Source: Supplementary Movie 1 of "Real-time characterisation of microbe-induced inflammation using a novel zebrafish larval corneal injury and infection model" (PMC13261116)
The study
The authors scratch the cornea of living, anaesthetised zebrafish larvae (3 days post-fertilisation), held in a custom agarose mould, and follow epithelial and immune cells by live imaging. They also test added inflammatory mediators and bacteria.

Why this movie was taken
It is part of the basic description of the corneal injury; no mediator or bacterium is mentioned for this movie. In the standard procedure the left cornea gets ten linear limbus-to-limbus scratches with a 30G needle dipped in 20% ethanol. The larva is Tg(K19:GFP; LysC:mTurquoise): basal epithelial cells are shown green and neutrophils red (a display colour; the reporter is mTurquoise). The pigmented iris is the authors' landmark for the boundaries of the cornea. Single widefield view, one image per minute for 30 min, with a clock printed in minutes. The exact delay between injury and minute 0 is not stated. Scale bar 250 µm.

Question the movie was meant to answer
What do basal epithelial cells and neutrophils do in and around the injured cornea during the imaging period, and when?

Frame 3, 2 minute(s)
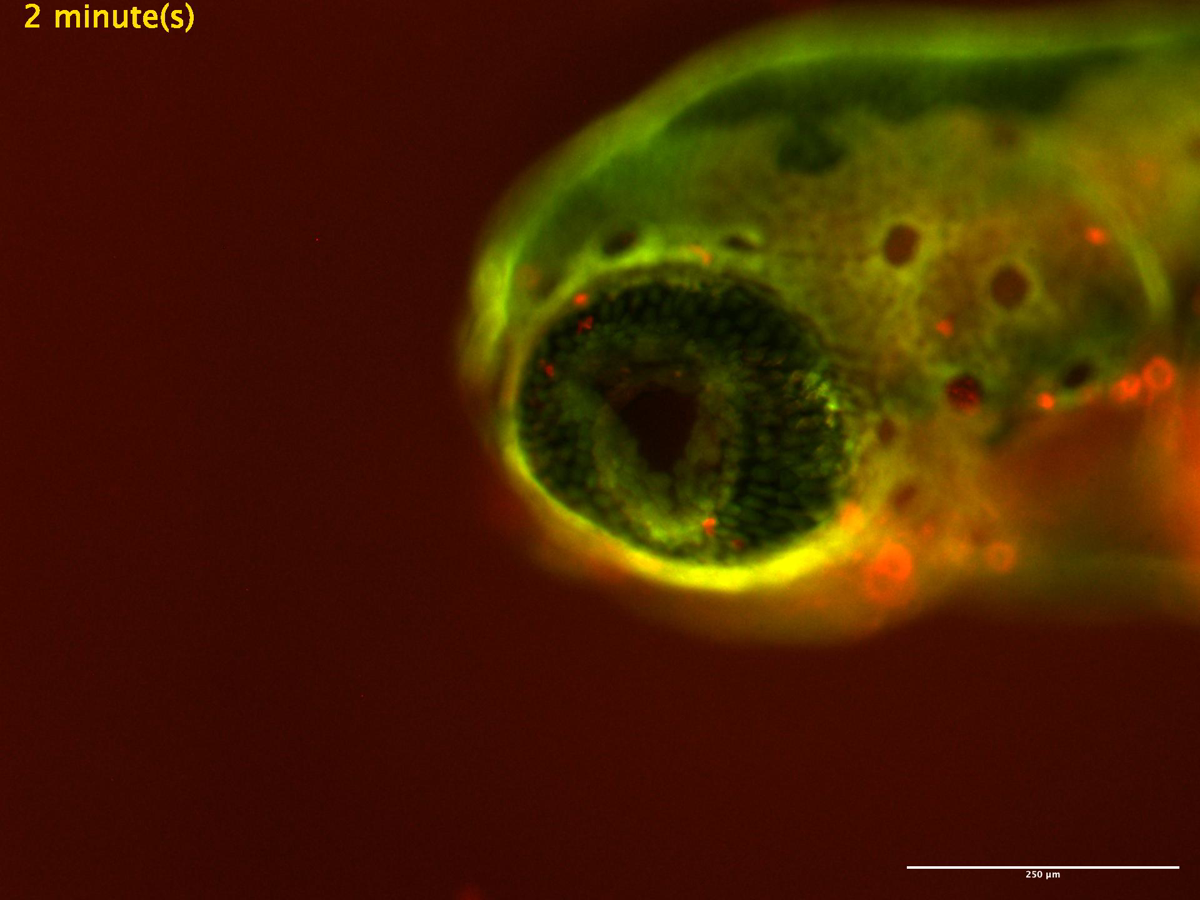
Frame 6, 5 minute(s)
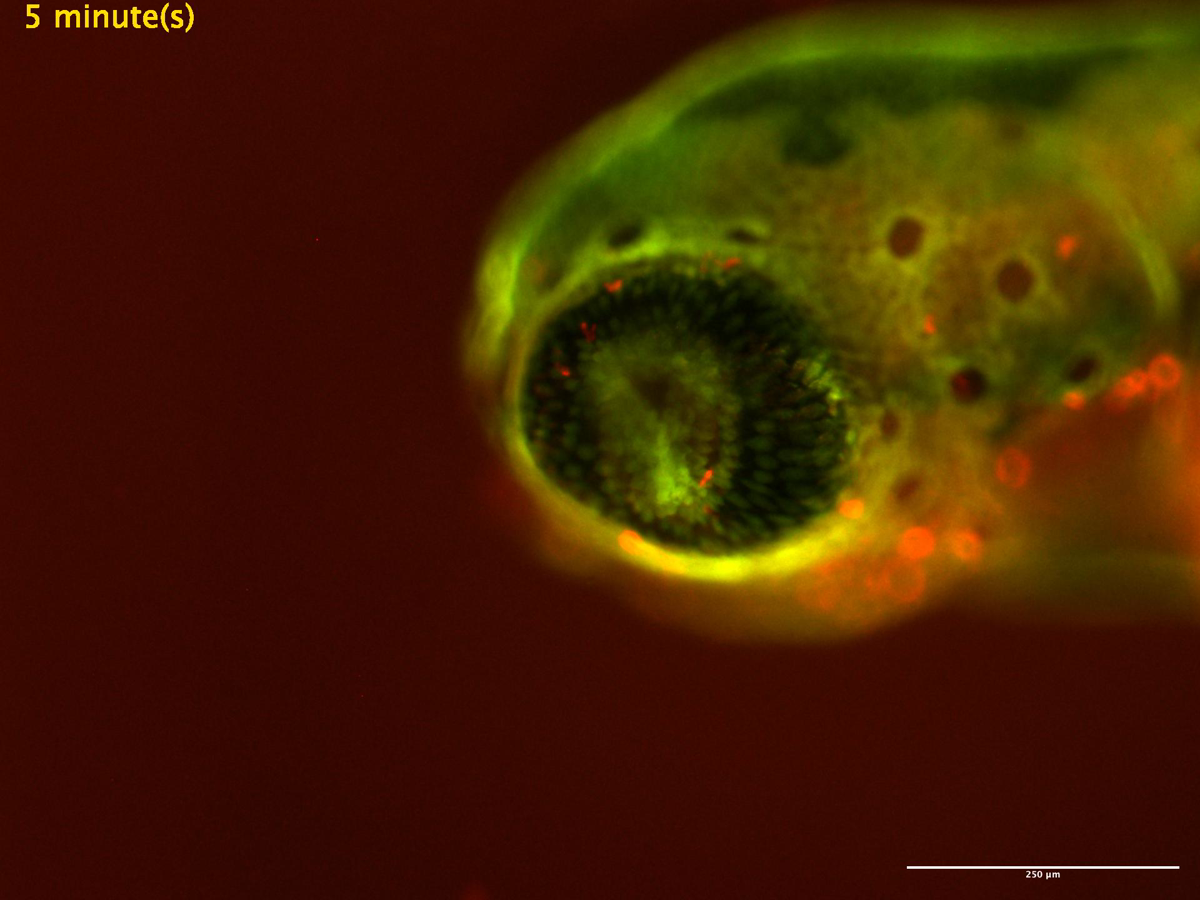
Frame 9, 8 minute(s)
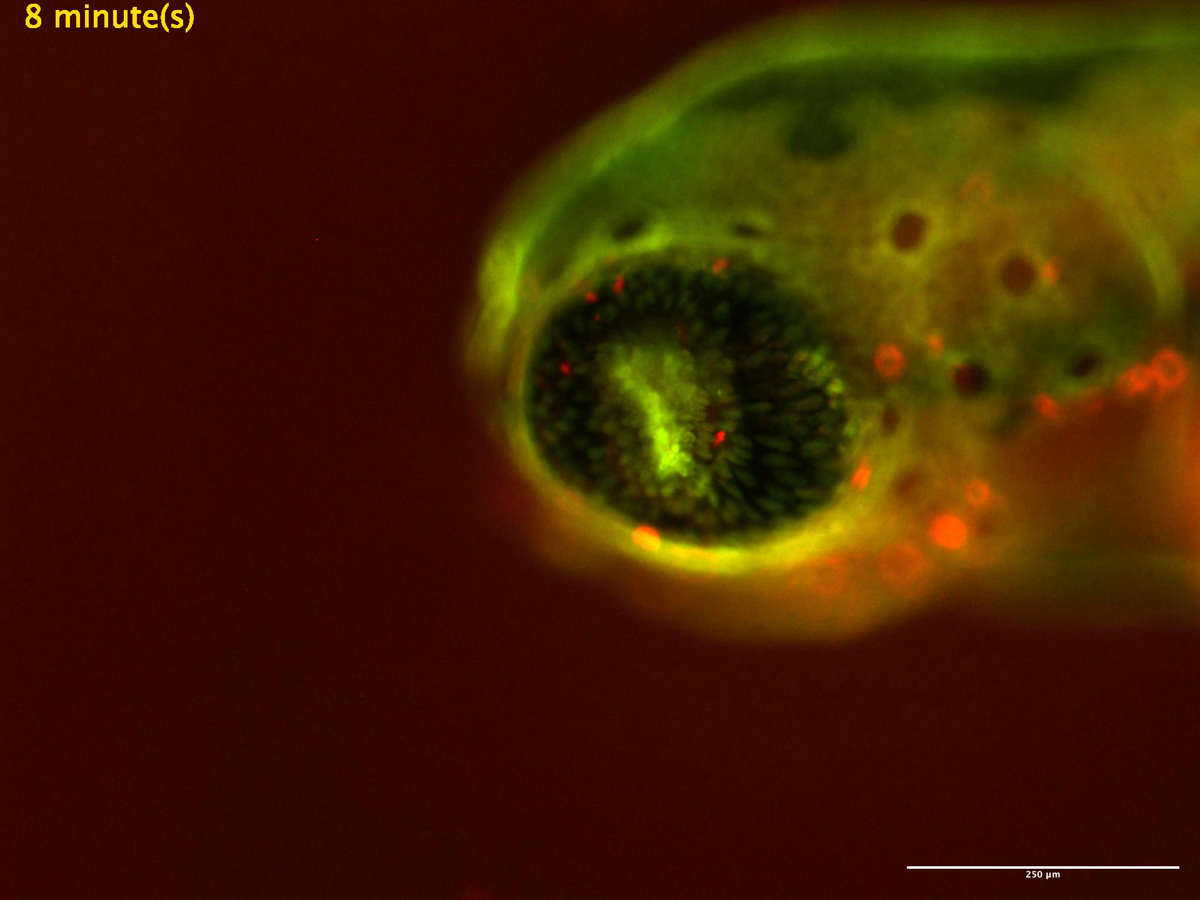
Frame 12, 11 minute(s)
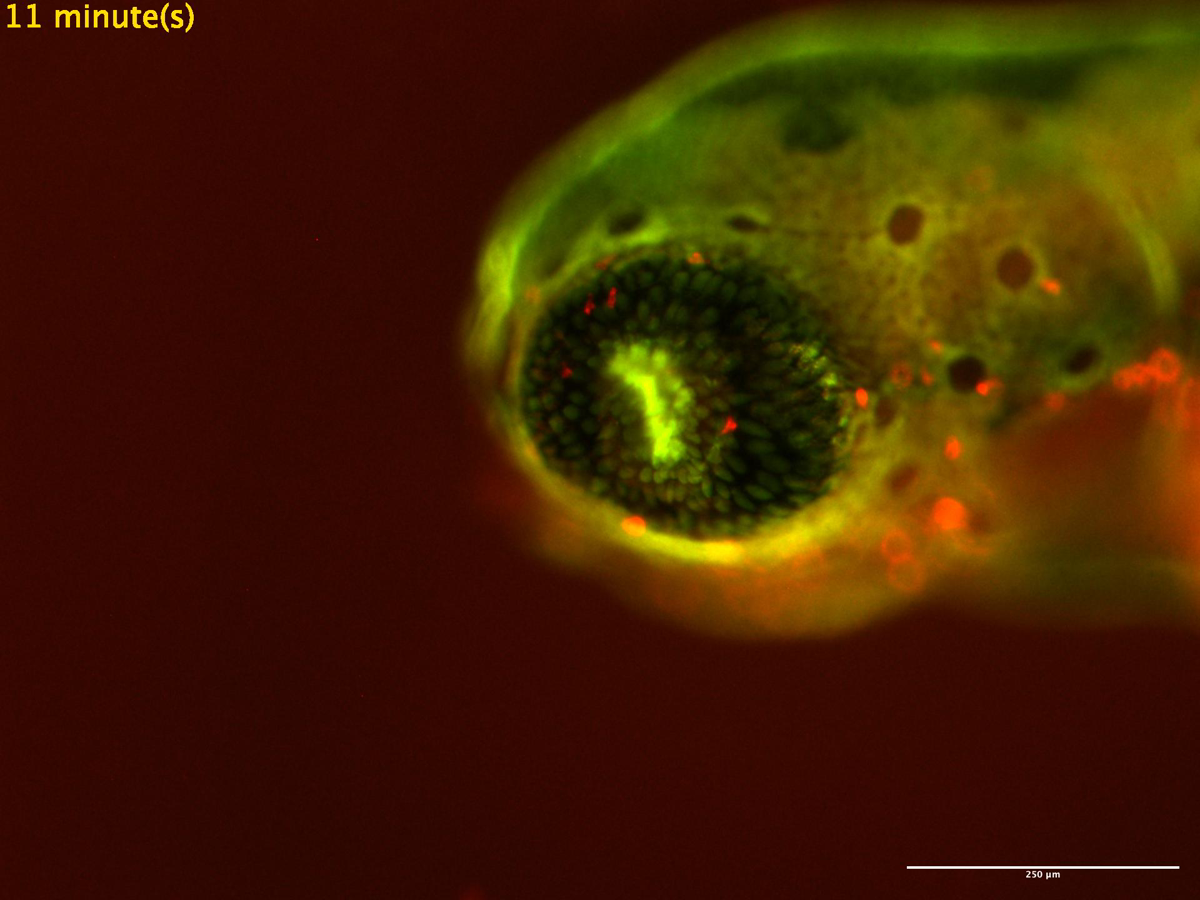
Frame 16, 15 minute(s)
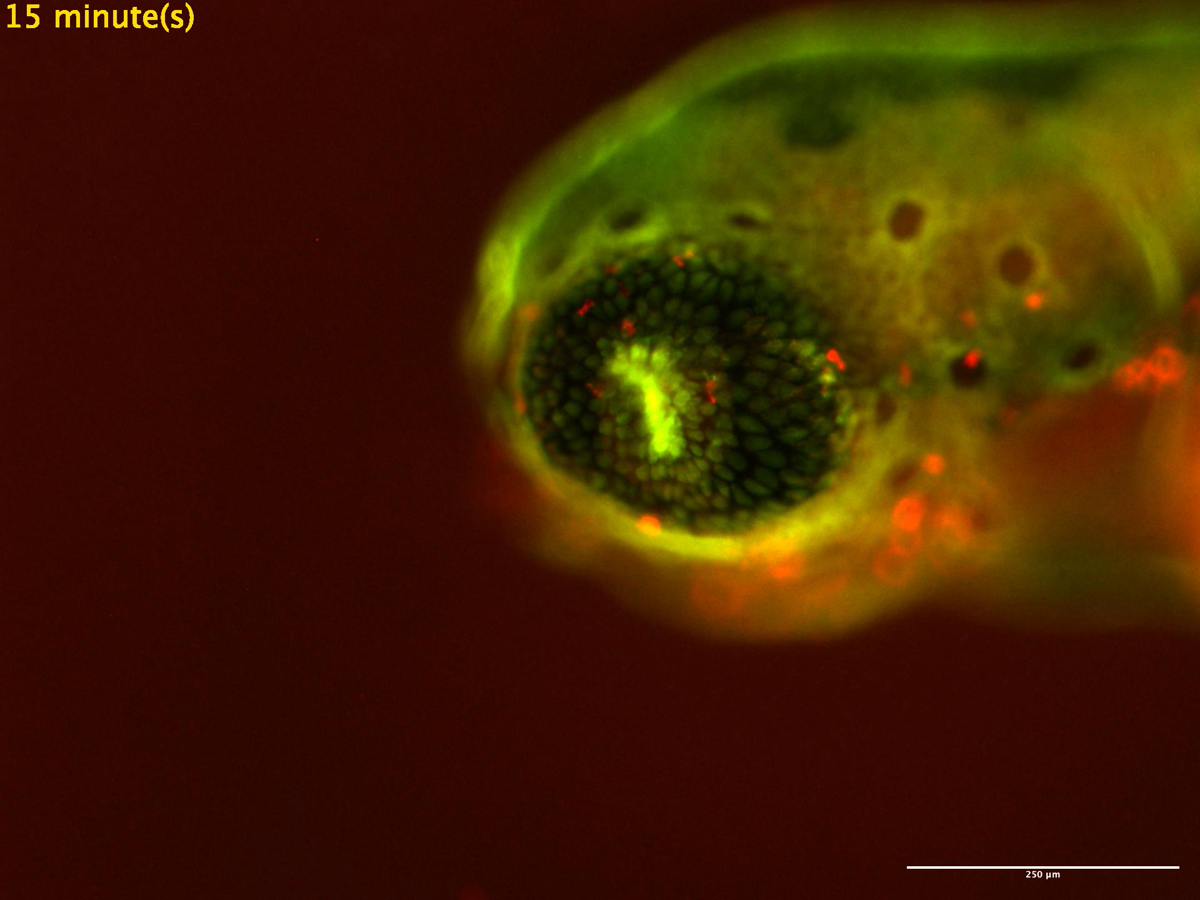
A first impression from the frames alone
One neutrophil seems to follow the limbus, turn in at a damaged-looking gate, then crawl much more slowly across the cornea. Frames: linked frame by frame, the cell described in the notes as climbing the caudal limbus appears to be the same cell as the later caudal entrant. It lingers ventrocaudally until about minute 6, follows the margin for very roughly 100 µm, with its longest one-minute step near minute 10-11, and turns inward at the bright irregular K19 patch around minute 14-15. It slows there at about minutes 16-20, then advances steadily toward the mound at about 5-6 µm per minute. The dorsal and dorsocaudal limbal cells also travel along the margin, reverse or stay out. Inference: the limbus may act as a track or barrier, with entry limited to breached places, and the avascular cornea may be a slower medium. That could explain why accumulation lags closure. One-minute sampling leaves some identity risk, and it is only one entrant.

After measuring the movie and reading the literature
One neutrophil rounds the eye, then enters cornea
One white blood cell really does travel round the edge of the injured fish eye, turn in and crawl more slowly, but it is one of at least three cells seen crossing the edge, only one of the two that could be compared slowed down inside, and the supposed damaged gate has a fainter counterpart in an uninjured eye.

What is missing comes first: no movie shows an unwounded eye, a wound sparing the limbus, a limbal or vessel marker, or fast imaging outside the rim. The proposed track, gate and slow cornea are therefore untested as causes, and the counts available do not favour a gate or a slow cornea.

The first reader's cell is real. After drift correction, one LysC-positive object is followed from minute 1 to minute 30. It idles ventrocaudally until minute 6, runs 118 µm net round the caudal rim at about 15 µm/min, turns inward near the bright K19 patch at minutes 14-16, and crawls towards the mound at about 6 µm/min. No competing cell lies near enough to make a swap likely.

It is not the only entrant. Three cells are seen crossing the rim: this one, a ventral neutrophil already at the wound edge at minute 0, and a rostrodorsal cell that reaches the mound at about minute 17. One of three crosses at the patch. Two of three first travel along the rim, as does a dorsocaudal cell that turns back, so rim travel itself is not unique. Of the two cells measurable on both sides, one slows and one does not. Inside, the ventral cell averages 11.8 µm/min, about twice the climber, whereas three other inner cells are slow. Movie 2 shows about 10-12 µm displacement per minute at every depth, with an approximate edge and no view outside the cornea.

The damaged gate is doubtful. The patch is present from the first frame and slowly fades; Fig. 1E, apparently this larva, leaves it outside the wound; the one uninjured cornea shown in Fig. 1D has fainter bright spots there. Lines converging on the patch keep local needle damage possible. Against my reading, entry in Movie 2 is clustered: six of six tracks from the first five minutes start dorsally. That sector nevertheless looks continuous rather than breached.

The source paper reports migration from the peripheral cornea and, in the passages read, no regional analysis. Its plotted sterile mean, about 0.08 µm/s, makes the climber's inner speed ordinary. Movement from limbus to wound is known in mouse abrasion, and wandering and direct tracks near wounds in zebrafish. What is left as new is one cell's path.

The best reading is ordinary recruitment with varied individual paths (about 80%). The slowing of this cell and the rim travel of three cells are seen; their cause is not.

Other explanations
1. Limbus as track/barrier with entry only at breaches (about 7%). For: rim travel in 3 cells (climber, C, dorsocaudal); the ventral cell enters where the wound nearly reaches the rim; fine lines converge on the patch, so needle damage there is not excluded; in Movie 2, 6 of 6 tracks starting in the first 5 min begin in the dorsal sector (52-100 degrees, 4-15 µm from the edge), so entry is not even (1 was already inside at the start). Against: only 1 of 3 crossings is at the patch; the Movie 2 sector looks continuous while the wound comes near the side edges; the patch is present at f1 and fades slowly (p95 128 to 85); similar but fainter bright K19 spots lie at that margin in the 1 uninjured cornea shown, Fig. 1D, a different fish; the Fig. 1E wound outline leaves the patch out.
2. Cornea as a slower medium (about 7%). For: the climber; slow A, B, E. Against: ventral cell; C speeds up (6.3 to 8.7); flat Movie 2 profile, though its mask shrinks from 590,016 to 250,669 px, so distance bins are approximate, and it contains no true outside-limbus speed.
3. Two cells joined by mistake (about 3%): candidate distances make it unlikely.
4. Drift or foreshortening as the main cause (about 3%): jitter is smaller than the change and the cap correction does not restore the margin speed.
5. Following a vessel or sinus round the eye: no vessel marker, cannot tell.

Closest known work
Nearest: PMC8329926 (opened, passages): mouse central corneal abrasion; PMNs leave limbal vessels round the avascular cornea and travel to the wound centre. Same: limbus-to-wound recruitment. Differs: adult mouse, no live tracks along the rim. Left as new: only the described path of one live zebrafish cell.
PMC13261116 (source, passages): migration from the periphery and mean speeds; no individual path or regional speed found.
PMC7917198 (opened, passages): zebrafish tail wound, 1-min frames; distant and local neutrophils do not differ in mean speed, but local ones have lower displacement and meandering index. Differs: no corneal boundary.
PMC7372224 (opened, passages): larval zebrafish neutrophils directed to wounds within minutes. Differs: no limbus.
PMC8741998 (opening of abstract only): rapid zebrafish corneal closure.
Nine searches returned no paper on neutrophils running along the limbus before entering a larval zebrafish cornea; title/abstract search only.

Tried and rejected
Raw-coordinate tracking: drift. Head-skin versus eye registration differ by about 8 px over the movie; the eye frame was used. Identity swap at the 33 µm step: no close alternative. Foreshortening: modelled, insufficient. Bright patch as damage: not distinguishable from a marginal feature. Movie 2 automatic tracks are fragmentary (22 tracks, some re-identifications), so pooled displacements and early starts only. Movie 4 not tracked: starts at 1 h, no surround. Withdrawn from my first draft: that rostrodorsal cell C enters without a rim detour; it travels about 31 µm along the rim first.

